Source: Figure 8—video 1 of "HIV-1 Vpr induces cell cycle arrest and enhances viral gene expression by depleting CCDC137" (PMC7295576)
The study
The authors look for the host proteins through which the HIV-1 accessory protein Vpr acts, and test how Vpr affects infected cells, in cell lines and in primary human cells.

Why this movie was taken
It follows a viral reporter in living primary human macrophages (blood donor #1, differentiated with GM-CSF). Cells were infected with a minimal HIV-1 genome (V1), with most viral genes deleted or inactivated and GFP in place of Nef, driven by the viral LTR; GFP (green) therefore marks infected cells and reports viral gene expression. Upper row: virus lacking Vpr (V1/δ-Vpr). Lower row: virus carrying HA-tagged Vpr (V1/HA-Vpr). Columns: transmitted light (left; called phase contrast in the caption, DIC in the methods), GFP (centre), overlay (right). Widefield imaging in an incubator microscope, starting 24 h after infection, one image every 30 min for 60 h. No scale bar or clock is given; frames are repeated in the file (about 121 distinct).

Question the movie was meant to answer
How does GFP signal behave over time in macrophages infected with each virus, and does it differ between the two?

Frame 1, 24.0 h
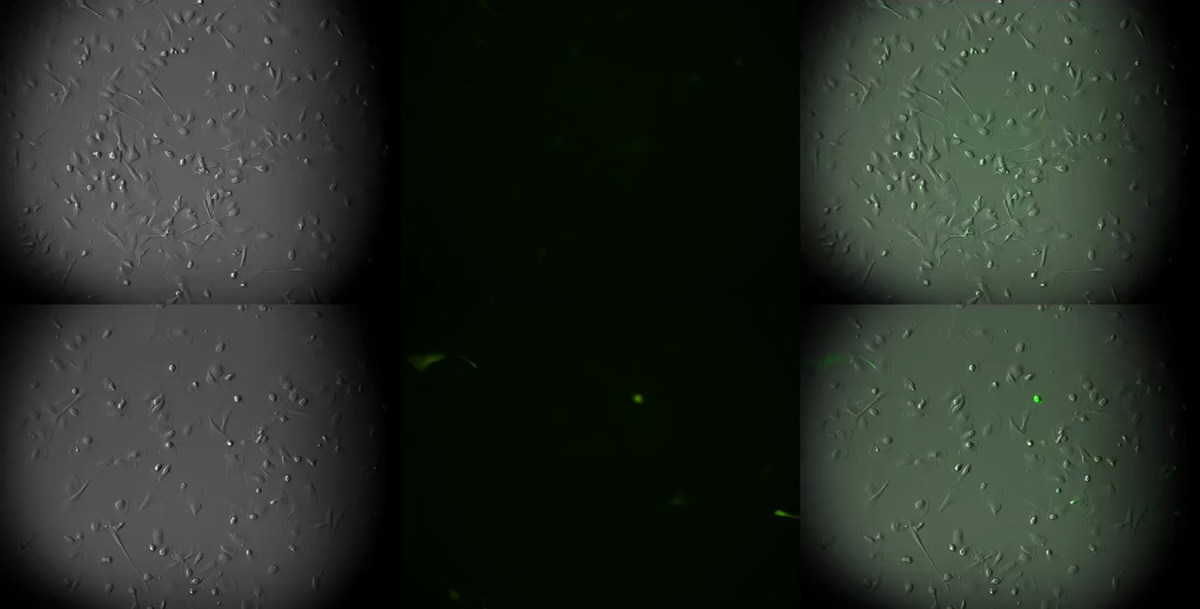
These are human macrophages, which normally do not divide, so HIV-1 has to work inside a resting cell. From other work, the virus copies its RNA into DNA, slowly here because SAMHD1 keeps nucleotides scarce, then enters the nucleus and integrates. The host polymerase then transcribes from the LTR, and the viral protein Tat, where present, amplifies that transcription. GFP replaces Nef in this genome, so a cell glows only once its provirus is being expressed. Vpr rides into the cell in the virion and recruits the DCAF1–CRL4 ubiquitin ligase to destroy host proteins; the experiment asks whether Vpr changes how strongly and how long macrophages express the provirus.

At 24 h, both cultures hold adherent cells, a mix of rounded and drawn-out spindle shapes typical of macrophages, and most are GFP-negative: uninfected, not yet expressing, or silent. Without Vpr, almost no signal rises above background. With Vpr, a handful of cells already express the reporter; GFP fills the body and thin tail of one spread cell, while another is compact and bright, perhaps rounded or dying. That hints at earlier or stronger expression with Vpr, even though this field holds fewer cells, but the counts are too small to settle it.

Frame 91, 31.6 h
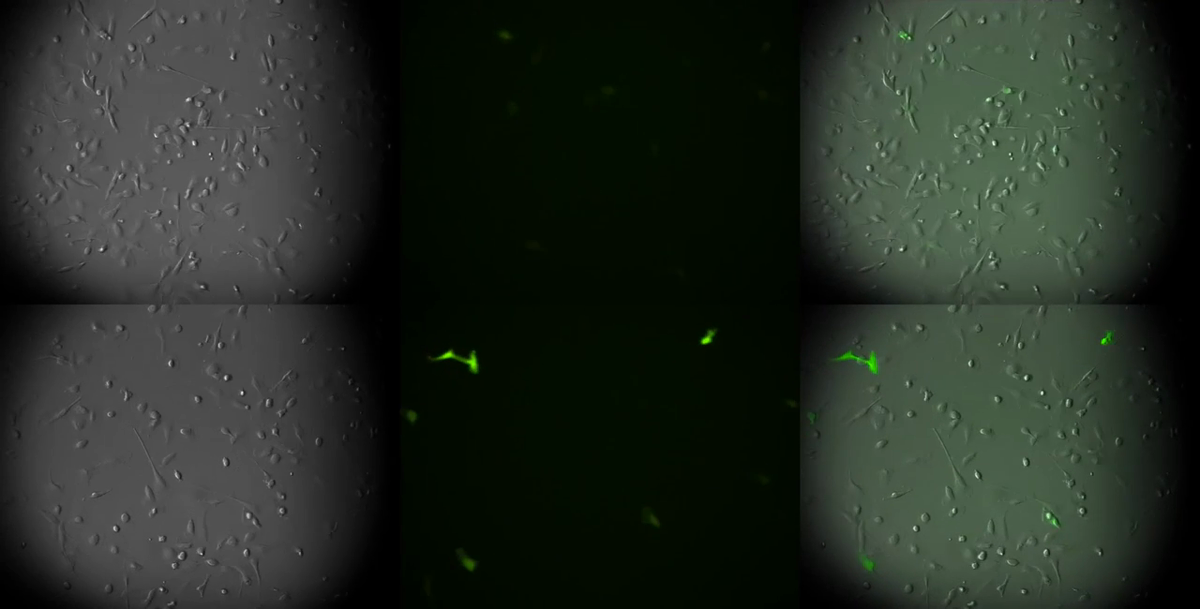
Cells expressing the Vpr-carrying provirus are still building up GFP. Over these 7.5 h the long spread macrophage gains about five-fold in total signal and the compact bright one about three- to four-fold, and a few dimmer cells also become brighter. Because GFP is stable, transcription from the LTR probably only has to outpace slow loss for the signal to climb, with Tat feedback, if this genome keeps it, steepening the rise. Part of the long cell's gain could come from it drawing together and moving inward from the dimly lit edge.

The compact bright cell was not dying, as I had suggested: from about 27.8 h it puts out protrusions and crawls away, still bright. The spread cell pushes out a broad front by 29 h, then shortens. Strong early expression is therefore compatible with active motility. The positive cell at the far edge disappears by 28 h, probably having crawled out.

Without Vpr, a few macrophages rise clearly above background from about 26.5 h, and one that can be followed at least doubles by 31.6 h, so these proviruses are not silent. Their output stays far lower despite a denser culture, strengthening the hint that Vpr favours expression.

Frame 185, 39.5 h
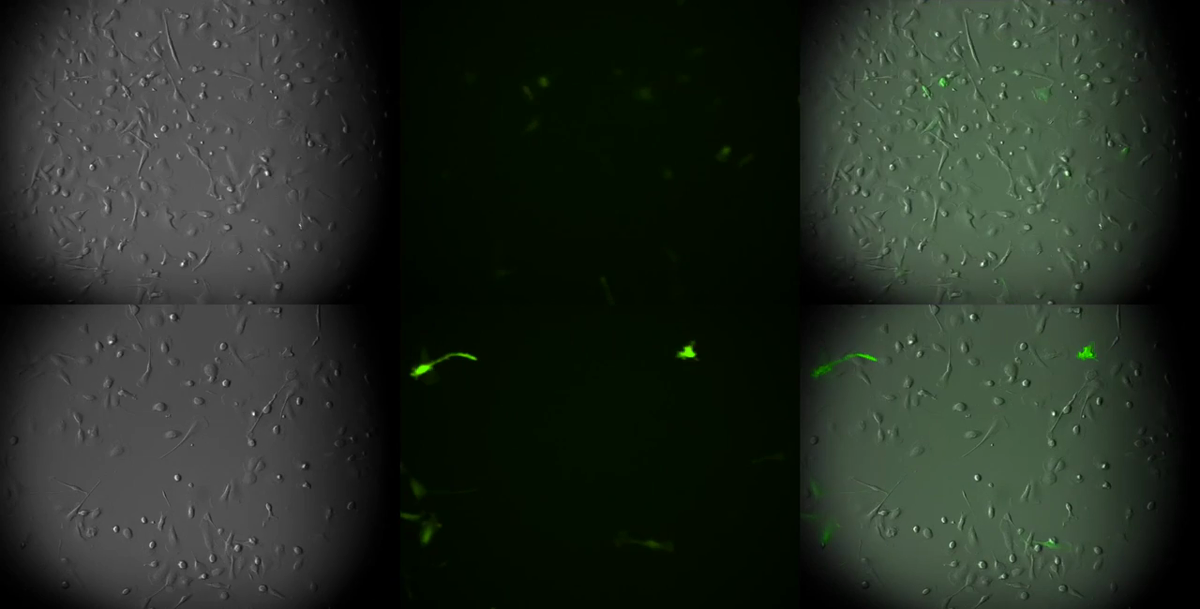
Proviral expression keeps building without Vpr, while the long Vpr expresser levels off. Without Vpr, several more dim macrophages are visible by 39.5 h, and at least one followed in place brightens several-fold, so GFP is accumulating in cells that stay in view, probably behind late-starting proviruses, though others may have crawled in. One moderately bright cell sits at the field's edge from 35.5 to 38.1 h, so stronger expression is possible without Vpr, but none matches the two brightest Vpr cells.

Those two cells remain highly motile. The long macrophage reverses polarity by 34.2 h, its broad end moving to the opposite side and leaving a thin tail, probably through Rac-driven protrusion and myosin contraction; its total GFP changes little. The other stretches into a dim strand at 38.1 h, then is compact and bright again by 39.5 h. That swing is too fast for stable GFP turnover: thinning spreads the same protein out, and the dim field margin deepens the dip. By 39.5 h this cell's total is nonetheless well above its level at 31.6 h, so it has probably gone on accumulating GFP. The dimmer Vpr cells show no clear rise.

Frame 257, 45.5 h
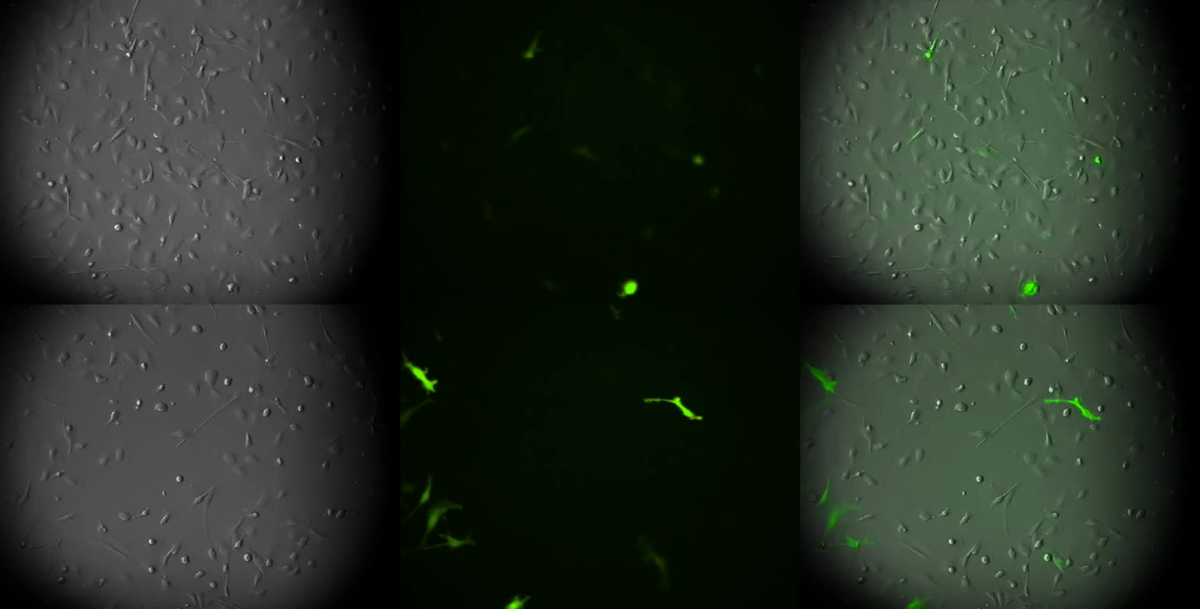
Single-cell variation and migration now blur the comparison between the two viruses. Without Vpr, one strongly expressing macrophage enters across the field's edge at 44.5 h and is rounded and nearly as bright as the best Vpr expressers by 45.5 h. It arrived already bright, so its provirus was active earlier. A provirus can therefore reach high output without Vpr, probably helped by its integration site; rounding also concentrates the signal. The other cells without Vpr remain much dimmer, but two that stay in view gain roughly 1.5- to three-fold in total GFP, so they are still accumulating the reporter.

With Vpr, the strong expressers keep their GFP while remodelling. The long macrophage is bent into a V whose vertex meets a dim neighbouring macrophage, which may be pulling on it, and withdraws its outer arm by 45.5 h, probably by myosin contraction. The other leaves only a dim strand in view at 42.5 h because its body has crossed the field's edge; it returns compact and bright, then is long yet still bright at 45.5 h. More positive cells also enter at the edges, so rising counts need not mean new expression.

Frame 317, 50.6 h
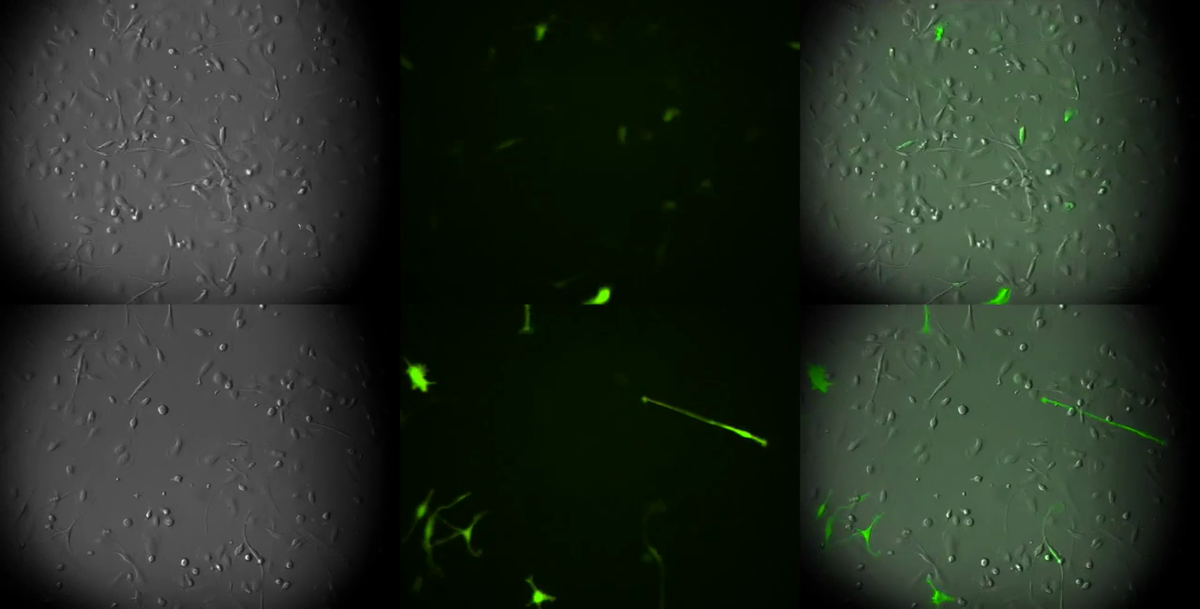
The roaming Vpr macrophage, which was the compact bright cell at 24 h, stretches rather than crawling as a unit. Its trailing tip stays nearly fixed while the opposite end advances, straightening its kinked body by 47.2 h and roughly doubling the cell's length by 50.6 h. The thick body slides toward the advancing end, leaving a thin tether. Front protrusion has probably outrun rear release, with integrin adhesions holding the tail against myosin pull. GFP stays strong in the body, so expression is sustained even as the tether dims. The once-long Vpr macrophage, now compact at the edge, is at least as bright. Long processes also occur among GFP-negative cells in both cultures, so this shape need not be a Vpr effect.

The clustered, dimmer Vpr cells extend branched arms and are accumulating GFP: the total in the branched one rises by more than half across this interval, more than shape alone should give. Another positive cell enters by 50.6 h.

Without Vpr, the bright round cell elongates, then compacts again, so its rounding was reversible, not death. Another expresser there has climbed to about half the strong cell's peak by slow accumulation, while most others remain dim.

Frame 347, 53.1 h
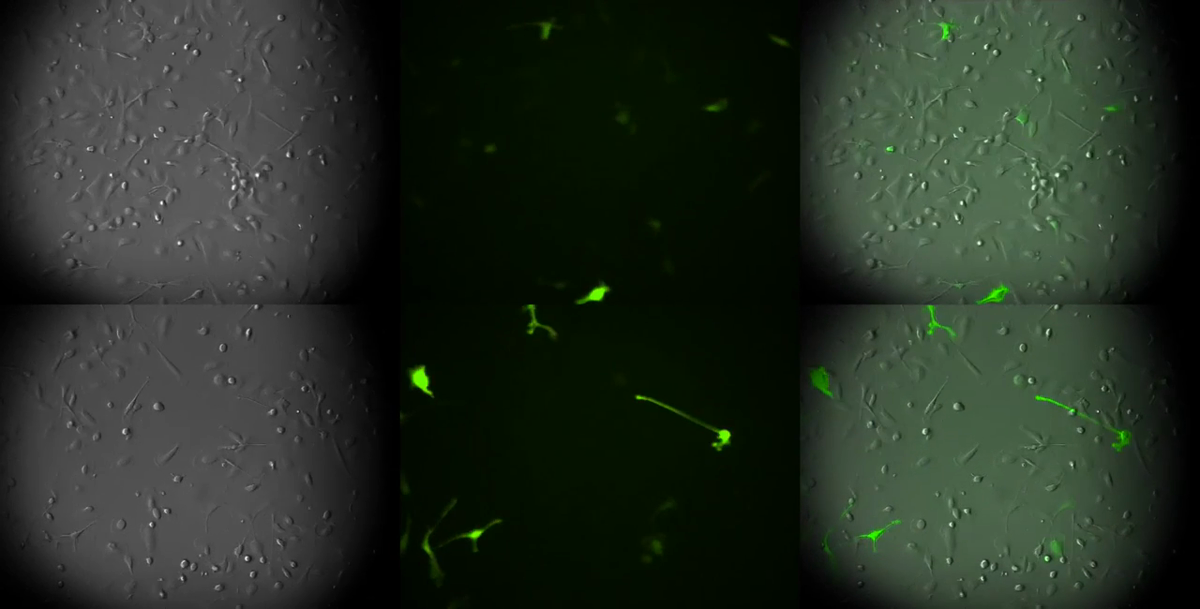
The roaming Vpr macrophage reverses its stretch by giving up its front rather than its rear. The far end starts to withdraw by about 51.5 h and the body gathers into a compact mass by 52.7 h, shortening the cell by about a fifth, while the trailing tip stays almost fixed on its thin tether. This supports my guess that the rear is firmly attached: myosin tension has probably pulled the weaker front adhesions loose. The cell is not simply rounding up to die, since it puts out small new lobes to one side by 53.1 h, probably actin-driven, and its body stays bright.

Other Vpr expressers also reshape. The cell at the near edge branches into a Y by 52.2 h, and a clustered cell draws its arms into a spindle, its body brightening partly by concentration; its total signal also rises by roughly a quarter, so accumulation probably contributes. One strong expresser leaves the field by 52.2 h, which is not loss of expression.

Without Vpr, the single strong expresser persists, a second cell holds at about half its peak, and the others stay dim.

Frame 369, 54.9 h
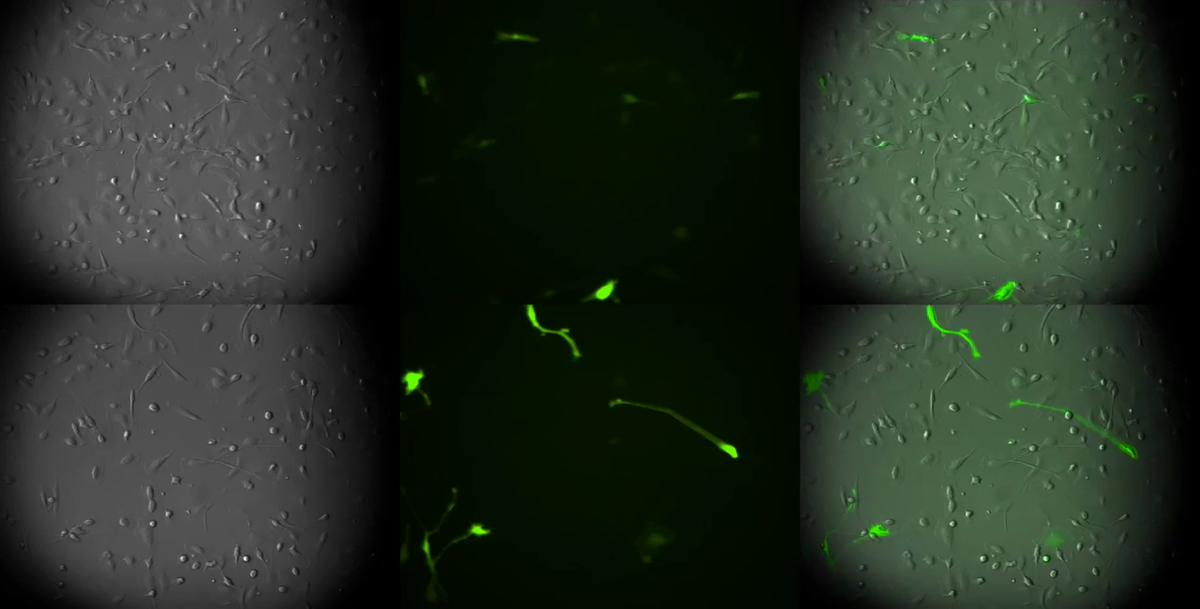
The roaming Vpr macrophage now stretches from both ends, which corrects my view that its rear is firmly anchored. From 53.7 h its thin tail tip moves steadily away from the body, hooks at 54.0 h and sprouts small lobes by 54.9 h, so the tail is probably crawling by its own actin protrusion. Meanwhile the side lobes on the body merge into one short front, which pushes outward and then folds into a compact wedge. The cell lengthens by roughly a third and its tether bends and dims, most likely because the cytoplasm thins, while the body stays bright.

The Y-shaped Vpr cell loses an arm by 53.7 h, then brings a brighter body into view; its apparent gain is mainly entry. The clustered spindle withdraws its arms into a compact, bright body by 54.6 h with little change in its total signal, so here concentration explains the brightening.

Without Vpr, the strong expresser persists and the others stay weaker, the best of them at about half its peak. One faint cell appears near the edge at 54.9 h, too abruptly for fresh expression, so it probably migrated in.

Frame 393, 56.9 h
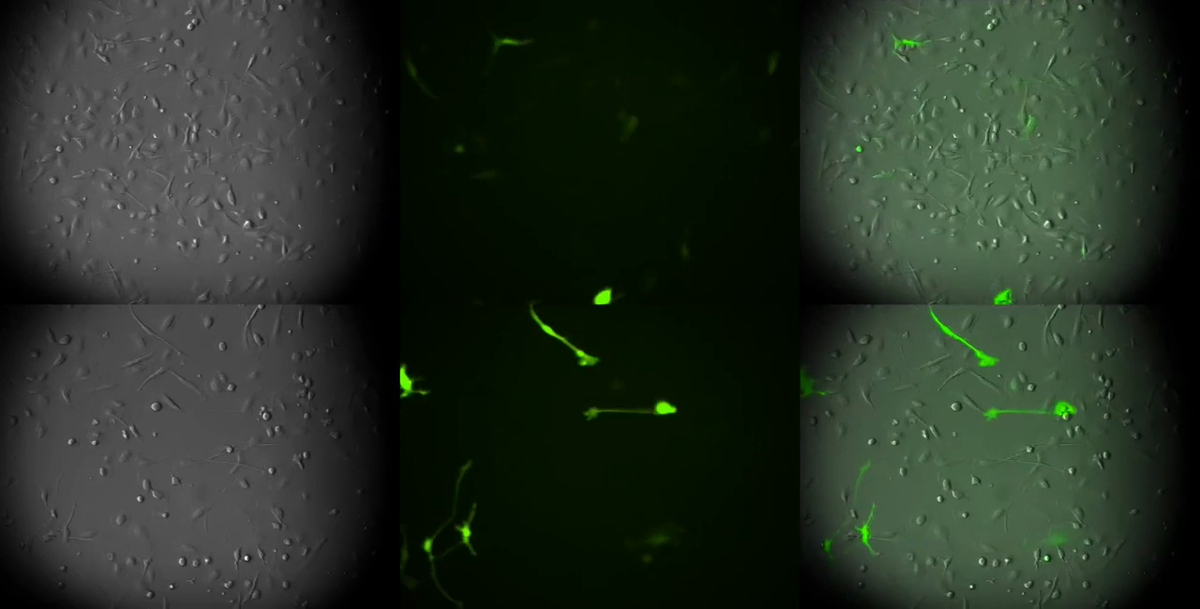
The roaming Vpr macrophage gives up its extended front and draws its body back toward the tail. Its length barely changes until 55.9 h, then drops by about a third within an hour, while the tail tip advances slightly and spreads into a lobed foot. The bent tether pulls straight as the bright body moves in, so it is probably under myosin tension, with the body end now the weaker attachment. The tail foot may be becoming the new front, which would be another polarity reversal.

The neighbouring Vpr cell straightens and spreads a lobed front at its inner end as its thicker body slides inward behind it. The clustered cell, compact at 54.9 h, extends several arms again, so its rounding was reversible. The bright cell at the near edge is moving partly out of view, not losing expression.

Without Vpr, the strong expresser withdraws its side processes and stays bright as it reaches the field's edge. One other holds moderate signal and the rest remain dim, so neither culture shows clear new activation.

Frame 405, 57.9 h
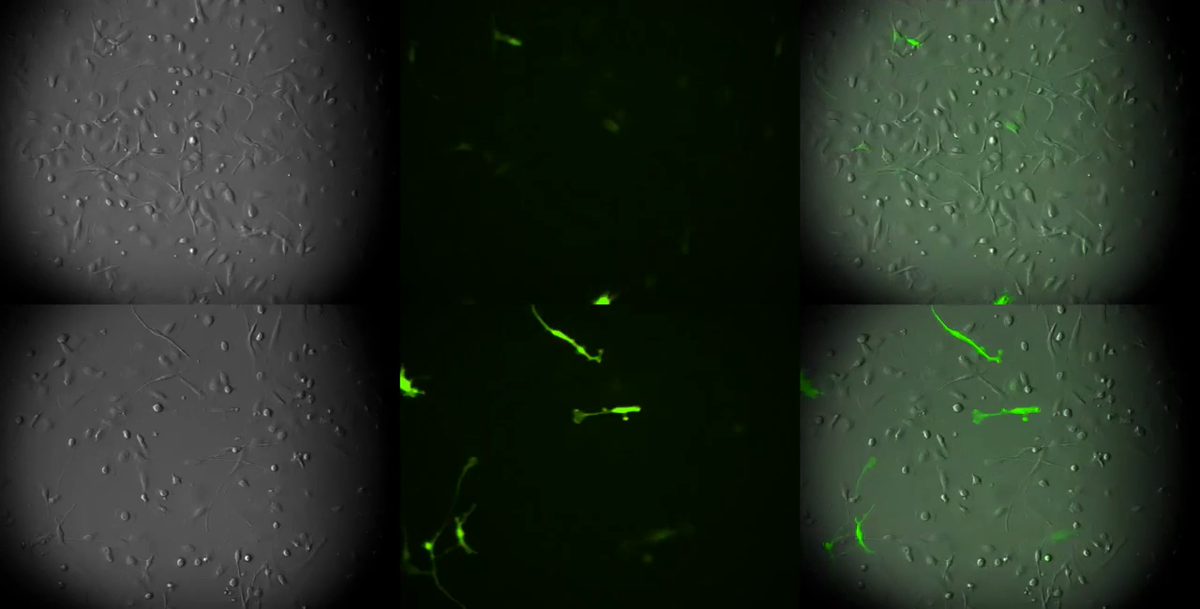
The roaming Vpr macrophage completes the polarity reversal I suspected: its former tail now leads. The lobed foot keeps advancing away from the body and opens into a small fan by 57.9 h, probably Rac-driven actin protrusion. Behind it, the rounded body first bulges and then stretches into a bright rod. The rear hardly moves at first, then is pulled in during the last half hour, shortening the cell by about a quarter. That delay suggests myosin tension built up until the rear adhesions let go. A small bright spot left beside the body may be a lobe joined by a strand too thin to see, or a shed fragment.

The neighbouring Vpr cell narrows its lobed front into a thin, hooked process while its thick body keeps sliding inward.

Without Vpr, the strong expresser is slipping out of the field, so its shrinking signal is not silencing. A compact dim cell there spreads and fades, probably by thinning, and neither culture shows clear new activation.

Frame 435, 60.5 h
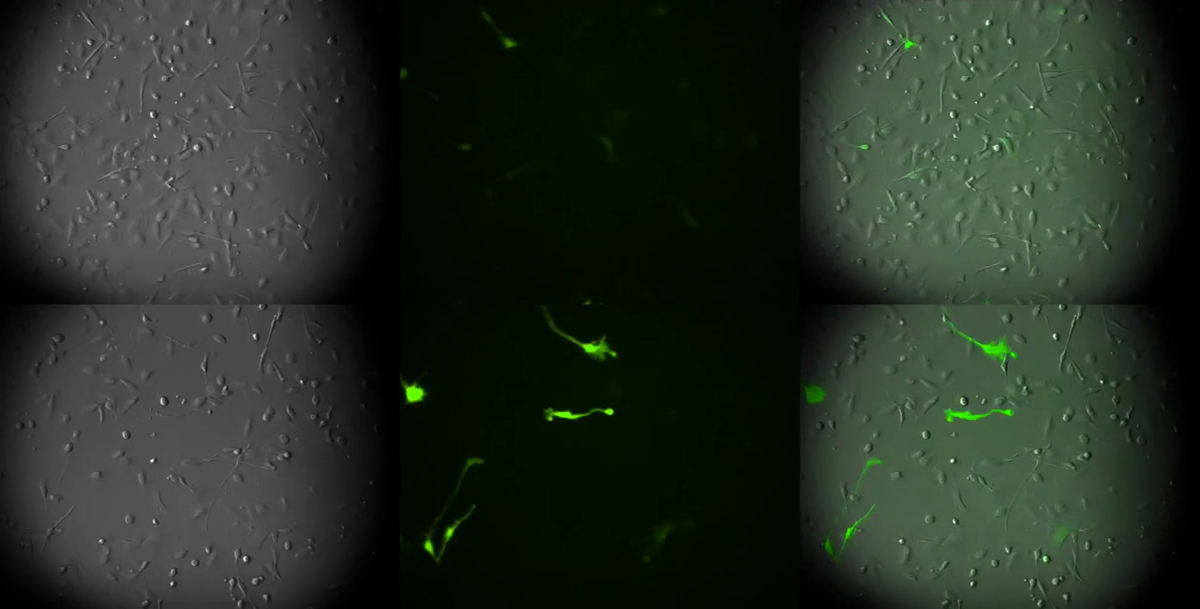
The roaming Vpr macrophage now moves its cell body into the new front, consolidating the reversed polarity. Bright cytoplasm shifts along the cell between 58.4 and 59.2 h, turning the old body into a thin tether with a bright terminal knob. Both ends then keep advancing at nearly constant length, so rear release keeps pace with protrusion. The tether buckles by 60.5 h, so tension on it has probably slackened. The spot beside the body joins it and is gone by 59.2 h, favouring a retractable lobe over a shed fragment.

The neighbouring Vpr cell does the same: its front forks by 58.8 h, then the bright body gathers there, leaving a dimmer tail. The clustered cell loses arms and becomes a spindle, while the bright, compact edge cell, which had been slipping out, moves back into view.

Without Vpr, the strong expresser has almost left and one moderately bright cell remains among dim ones, so the sharper contrast between cultures partly reflects migration, not silencing.

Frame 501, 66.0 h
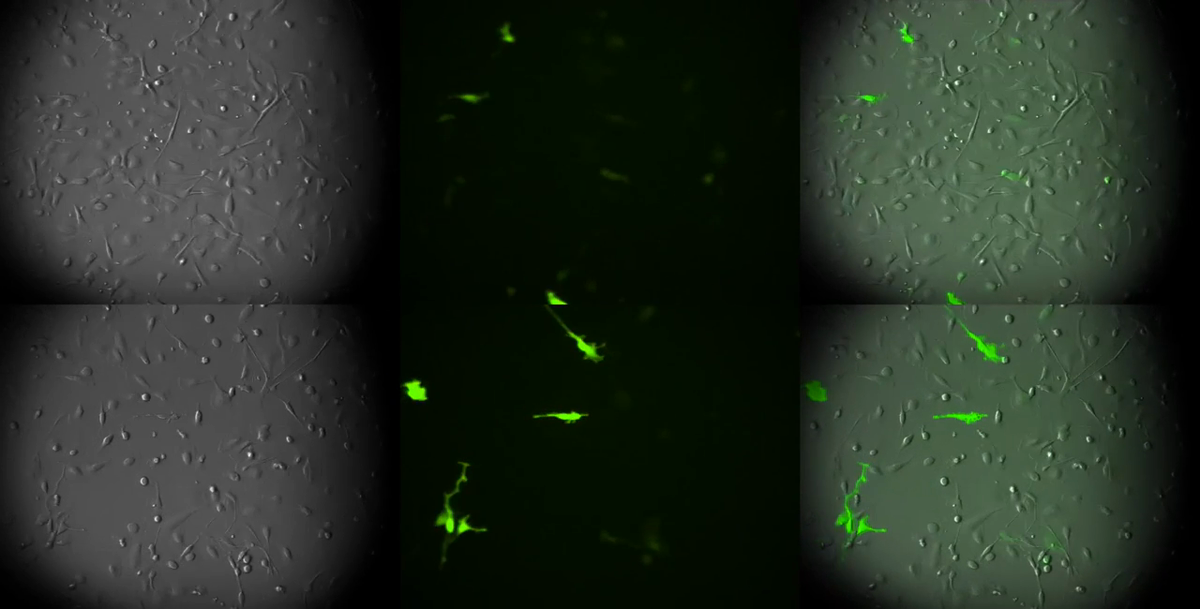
The roaming Vpr macrophage abandons its new front and moves its body back toward the knobbed end, reversing polarity again. The front advances until 62.3 h while the tether pulls straight, so tension on it has returned. The knob is then hauled in, shortening the cell by about a quarter by 64.2 h, probably through myosin contraction. Bright cytoplasm gathers at the knob end, which sprouts small protrusions by 66.0 h, leaving the old front as a thin tail.

The neighbouring Vpr cell keeps a multi-lobed front, and the edge cell stays compact but extends short protrusions. A clustered cell swings into a new orientation, the long process of its oval neighbour thickens and kinks, and a dimmer cell joins them from 64.2 h and slips behind the oval body by 66.0 h. The cluster's total GFP rises by more than the newcomer brings, so its older members are still accumulating reporter.

Without Vpr, a cell moves inward from the edge from about 61 h and brightens as it comes, and another, very bright, enters by 65.1–66.0 h. The moderately bright cell already present compacts and keeps gaining signal. Strong expression clearly does not require Vpr, though strong expressers remain fewer here.

